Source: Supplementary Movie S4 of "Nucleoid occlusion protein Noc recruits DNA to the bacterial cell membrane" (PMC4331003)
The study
Noc is a Bacillus subtilis protein that binds specific DNA sequences (NBSs) scattered around the chromosome and helps prevent division over the nucleoid. The authors investigate what Noc needs in order to act.

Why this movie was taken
To follow a multi-copy plasmid carrying NBSs in living cells. Strain DWA429 carries plasmid pDWA117 (8 NBSs plus a tetO array) and makes TetR-mCherry, which binds tetO and so reports the plasmid, under xylose control. The only copy of noc is under an IPTG-inducible promoter. Cells were grown in competence medium with 0.5% xylose and, in this movie, no IPTG, so Noc is not induced. A companion movie shows cells after 2 h with IPTG. The file label and order point to the uninduced movie, but the condition is not printed in the frames. Top: phase contrast. Bottom: TetR-mCherry, epifluorescence, in greyscale. One frame every 10 s for 60 s; clock in seconds. Scale bar 5 µm.

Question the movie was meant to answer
Where in the cells is the plasmid signal when Noc is not induced, and does its position change over a minute?

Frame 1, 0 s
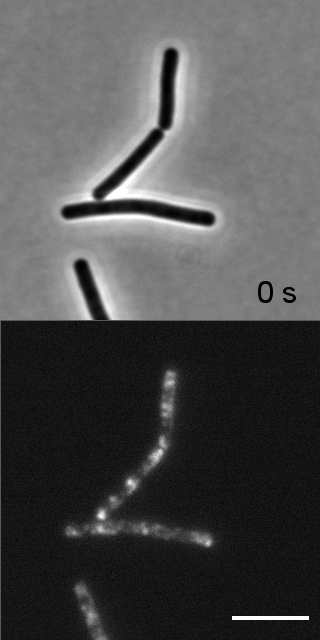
These *Bacillus subtilis* rods carry many copies of a plasmid bearing both Noc-binding sites and a tetO array. TetR-mCherry binds tetO, so its bright patches report plasmid, while unbound TetR probably adds haze. Noc normally sits on its sites across the chromosome and helps keep the FtsZ division machinery from cutting through the nucleoid. Here its sites are on a small, separate DNA molecule, so any effect of Noc on where DNA goes can be read apart from the bulk chromosome. Without IPTG, which is presumably the case here, the plasmid should have its binding sites nearly empty, and its position should reflect diffusion, crowding by the nucleoid and clustering of copies.

At the start, the plasmid is spread along the whole length of each cell in uneven clumps. Some lie near the poles and others along the cell body, with no consistent confinement to the cell edge. The diagonal cell has the most distinct clumps, separated by dimmer gaps that might be nucleoid, though DNA is not stained. The long cell beneath it has a more continuous, mottled signal. The rods are smooth and phase-dark, so they look intact. One frame cannot show whether the clumps are mobile or anchored; the next frames, 10 s apart, test that.

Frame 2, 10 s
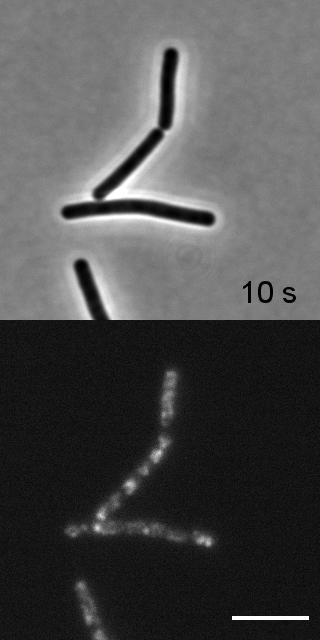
The plasmid clumps reorganise within 10 s, too fast for growth to matter: the plasmid signal still ends in nearly the same place at the upright cell's free pole and the long cell's far pole, while its pattern between them changes. The phase image is the same still in both frames, so it says nothing about growth. In the diagonal cell, the elongated plasmid patch nearest the upright cell is now a compact clump with a smaller, separate one beside it. Toward the long cell, two clumps look dimmer and more diffuse, and the patches in the upright cell have evened out.

The movement is limited, though: the bright clump near the middle of the diagonal cell and several in the long cell stay within 0.1-0.2 µm of their earlier places. That fits plasmid copies, singly or clustered, jostling locally in a crowded cytoplasm, perhaps hemmed in by nucleoid, rather than roaming the whole cell or being fixed. Single high-copy plasmids in E. coli diffuse at about 0.002 µm²/s (PMC3902917), which would give steps of roughly 0.2 µm in 10 s. Dimming alone is weak evidence, since mean signal falls by about a tenth, probably by bleaching. Plasmid still shows no consistent preference for the cell edge, as expected if Noc is absent or scarce.

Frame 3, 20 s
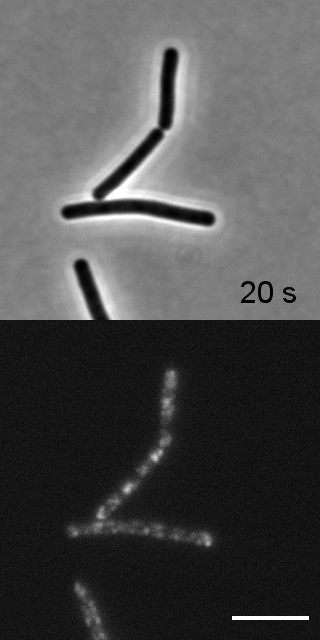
The plasmid keeps rearranging, and some of it moves more than the rest. In the long cell, the compact focus beside the tip of the diagonal cell has spread into a dimmer patch. Faint TetR-mCherry now fills plasmid-poor gaps near both ends, and the paired clump at the far pole has become one broader patch. Bleaching alone could not add signal to those gaps, so plasmid copies have probably spread along the cell, although shifts in focus may contribute. Plasmid can therefore enter those gaps, so they are not sealed. Several of the long cell's small foci lie toward its two flanks in this frame, as they might if copies pass between nucleoid and envelope.

In the diagonal cell, by contrast, the clumps keep their order and rough spacing and change mainly in shape, although the mid-cell one has shifted about 0.2-0.3 µm toward the long cell. They may be plasmid clusters slowed by their size or caged between nucleoid lobes; without a DNA stain, I can't tell which. In the upright cell, signal fades near the lower end and strengthens in a mid-cell clump. Elsewhere plasmid occupies the cell interior as well as its margins, and no continuous line of it follows the envelope.

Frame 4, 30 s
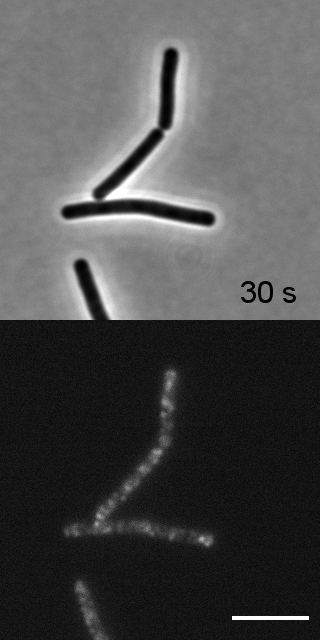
The plasmid clumps in the diagonal cell are loosening while roughly holding their places. The bright mid-cell clump is dimmer and drawn out along the cell axis, and a small focus has appeared in the gap beside it, on the side toward the long cell. Several neighbouring clumps remain within a few tenths of a micrometre of where they were. That refines my caging idea: if nucleoid lobes confine these clusters, they do so leakily, and copies probably exchange between clusters that persist. Bleaching or a focus shift could explain the dimming, but bleaching would not create the new focus.

Elsewhere the plasmid also regroups locally. In the long cell, signal gathers into a broader mid-cell patch, and the patch at the far pole resolves into closely spaced foci. In the upright cell, the mid-cell clump becomes an oblique patch with a small focus below it. Plasmid still lies across the cell width without settling along the envelope, consistent with motion not tethered by Noc.

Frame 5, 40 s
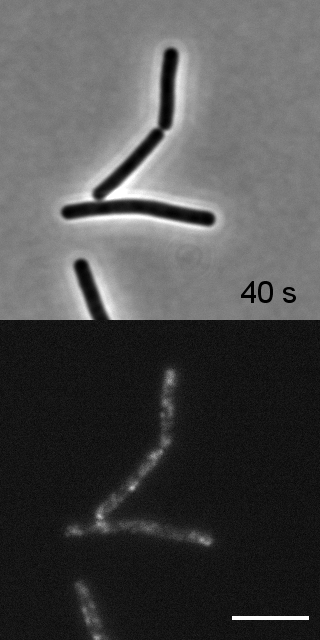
The plasmid clusters are loosening and tightening reversibly: the mid-cell clump of the diagonal cell, drawn out 10 s ago, is now a compact bright focus at nearly the same place. My earlier "loosening" was therefore one swing of a fluctuation, not the start of dispersal. Bleaching cannot brighten a focus, so plasmid copies have probably regathered there, or a cluster has moved into focus. Toward the upright cell, the next clump has smeared into a streak, and the small focus in the gap has gone, as expected if copies exchange between neighbouring clusters.

The long cell shows the same local trading: plasmid signal now fills the dim stretch just inside the far pole, while the small focus nearer mid-cell has faded. The upright cell's oblique patch and its small companion focus largely persist, so mobility differs between clusters. Plasmid still shows no sustained alignment along the envelope, consistent with little or no Noc-dependent tethering, though only the induced cells can test that.

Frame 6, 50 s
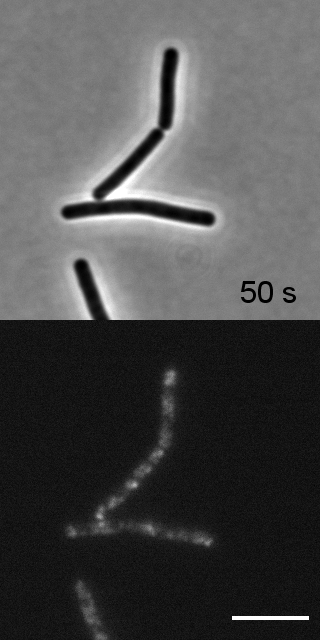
The plasmid has regrouped even in the cell where it looked steadiest. In the upright cell, the oblique patch and its companion focus have merged into one smooth mid-cell patch, while the signal at the lower end has spread out. Plasmid at the free pole stays concentrated, now with a clearer dim gap beneath it. The shapes that persisted at 40 s have therefore gone, but the mid-cell patch stays centred at nearly the same point along the cell. What changed was how copies were arranged within that region, more than which region held them.

Meanwhile, plasmid in the diagonal cell has resolved from a streak into a row of discrete clumps, with the mid-cell focus holding its place to within about 0.2 µm, and in the long cell the broad mid-cell patch has a new bright focus. Sharpening in some cells alongside smoothing in another argues against a uniform focus shift, though local tilt remains possible. Copies are probably mixing over short distances, perhaps collecting between nucleoid lobes. Plasmid still spans the cell width, without the lasting edge alignment that envelope tethering would give.

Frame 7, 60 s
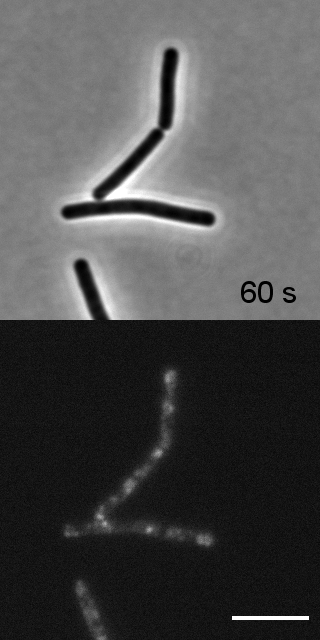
Plasmid copies keep gathering and dispersing locally inside the rods. In the upright cell, the smooth mid-cell patch has tightened into a rounded focus, so the smoothing at 50 s was probably another brief fluctuation. In the long cell, the nearly continuous plasmid signal between mid-cell and the far pole has separated into discrete clusters, and the gaps have returned. The diagonal cell's mid-cell cluster broadens and its centre moves about 0.2 µm back toward the long cell, while its neighbour toward the long cell dims and the one near the upright cell sharpens.

Across the minute, plasmid changes grouping within seconds but shows little clear long-range travel: clumps wander by a few tenths of a micrometre, and the regions rich in plasmid at the start are mostly still rich at the end. The ends of the plasmid signal at the upright cell's free pole and the long cell's poles stay within about 0.15 µm, so growth adds little. This fits local diffusion and exchange in crowded cytoplasm, perhaps limited by nucleoid, though 10 s sampling cannot track individual copies. Plasmid shows no stable alignment along the envelope, as expected if Noc is scarce; whether Noc changes this needs the induced cells.

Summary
TetR-mCherry bound to tetO reports a multi-copy plasmid that also carries Noc-binding sites. In *B. subtilis*, Noc spreads from such sites onto neighbouring DNA, brings it to the membrane and restrains the division machinery (PMC8429893). Without IPTG, Noc should be scarce, so plasmid position should reflect diffusion, clustering and crowding by the nucleoid.

At 0 s plasmid lay in uneven clumps along every rod. By 10–20 s patches had changed shape and plasmid-poor gaps in the long cell had partly filled. The diagonal cell's mid-cell clump was drawn out at 30 s, compact at 40 s and broader at 60 s, wandering about 0.3 µm, so clusters loosen and tighten reversibly. The upright cell's patches smoothed at 50 s and a rounded focus formed by 60 s, while the long cell's signal separated into discrete clusters. The phase panel is one repeated still and cannot report growth, but the ends of the plasmid signal at the upright cell's free pole and the long cell's poles stay within about 0.15 µm, so growth explains little. Copies probably diffuse and exchange locally. Mean signal falls by about a third, probably by bleaching, and focus shifts may contribute.

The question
Without Noc induction, plasmid occupies the length and width of the cells as changing clumps, including the poles, with no lasting line along the envelope. Its local distribution changes within 10 s: compare 0 with 20 s, 30 with 50 s, and 50 with 60 s. The broad pattern lasts longer: profiles along the cells correlate at about 0.8 after 10 s and still about 0.6–0.75 after 60 s.

The companion induced movie shows that the edge can be resolved. There plasmid forms two tracks along the flanks, with separate peaks on both sides in about 35–55% of positions, against 0–20% here, usually under 15%. That fits Noc bringing plasmid to the envelope, but it still moves there too. The limits are 10 s sampling, which cannot follow individual copies, one field per condition with few cells, and no membrane or DNA marker. The movie legend, not the frames, gives the uninduced condition.

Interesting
1. Plasmid persists at some poles in all frames: the long cell's far pole, the upright cell's free pole and the diagonal cell's tip beside the long cell. The free-pole quarter of the upright cell holds about 25–32% of its signal throughout. Nucleoid exclusion could hold plasmid there, as for a ColE1-type plasmid in *E. coli* (PMC3902917). I am confident of the persistence and unsure of the cause. A DNA stain and nucleoid compaction would test it.

2. Clumps in the diagonal cell keep rough order and spacing while changing shape. Spaces between nucleoid lobes may collect plasmid, or TetR may bridge tetO arrays. In *E. coli*, tetO-marked plasmids collected between nucleoids in filaments yet seemed to move as independent units (PMC3902917), which favours the first idea. I have low confidence in the cause here. Fast two-colour imaging, and a plasmid marked with fewer tetO copies or a weaker-binding TetR, would separate these.

3. The long cell is about 9.8 µm, against roughly 5 and 6 µm for its neighbours, with no visible constriction. It may be a chain with unseen septa or a cell with delayed division. In the induced movie, one cell or chain is at least 20 µm and another more than 16 µm, so extra Noc may delay division, but one field cannot show it. Membrane staining, FtsZ imaging and length measurements with and without IPTG would test it.

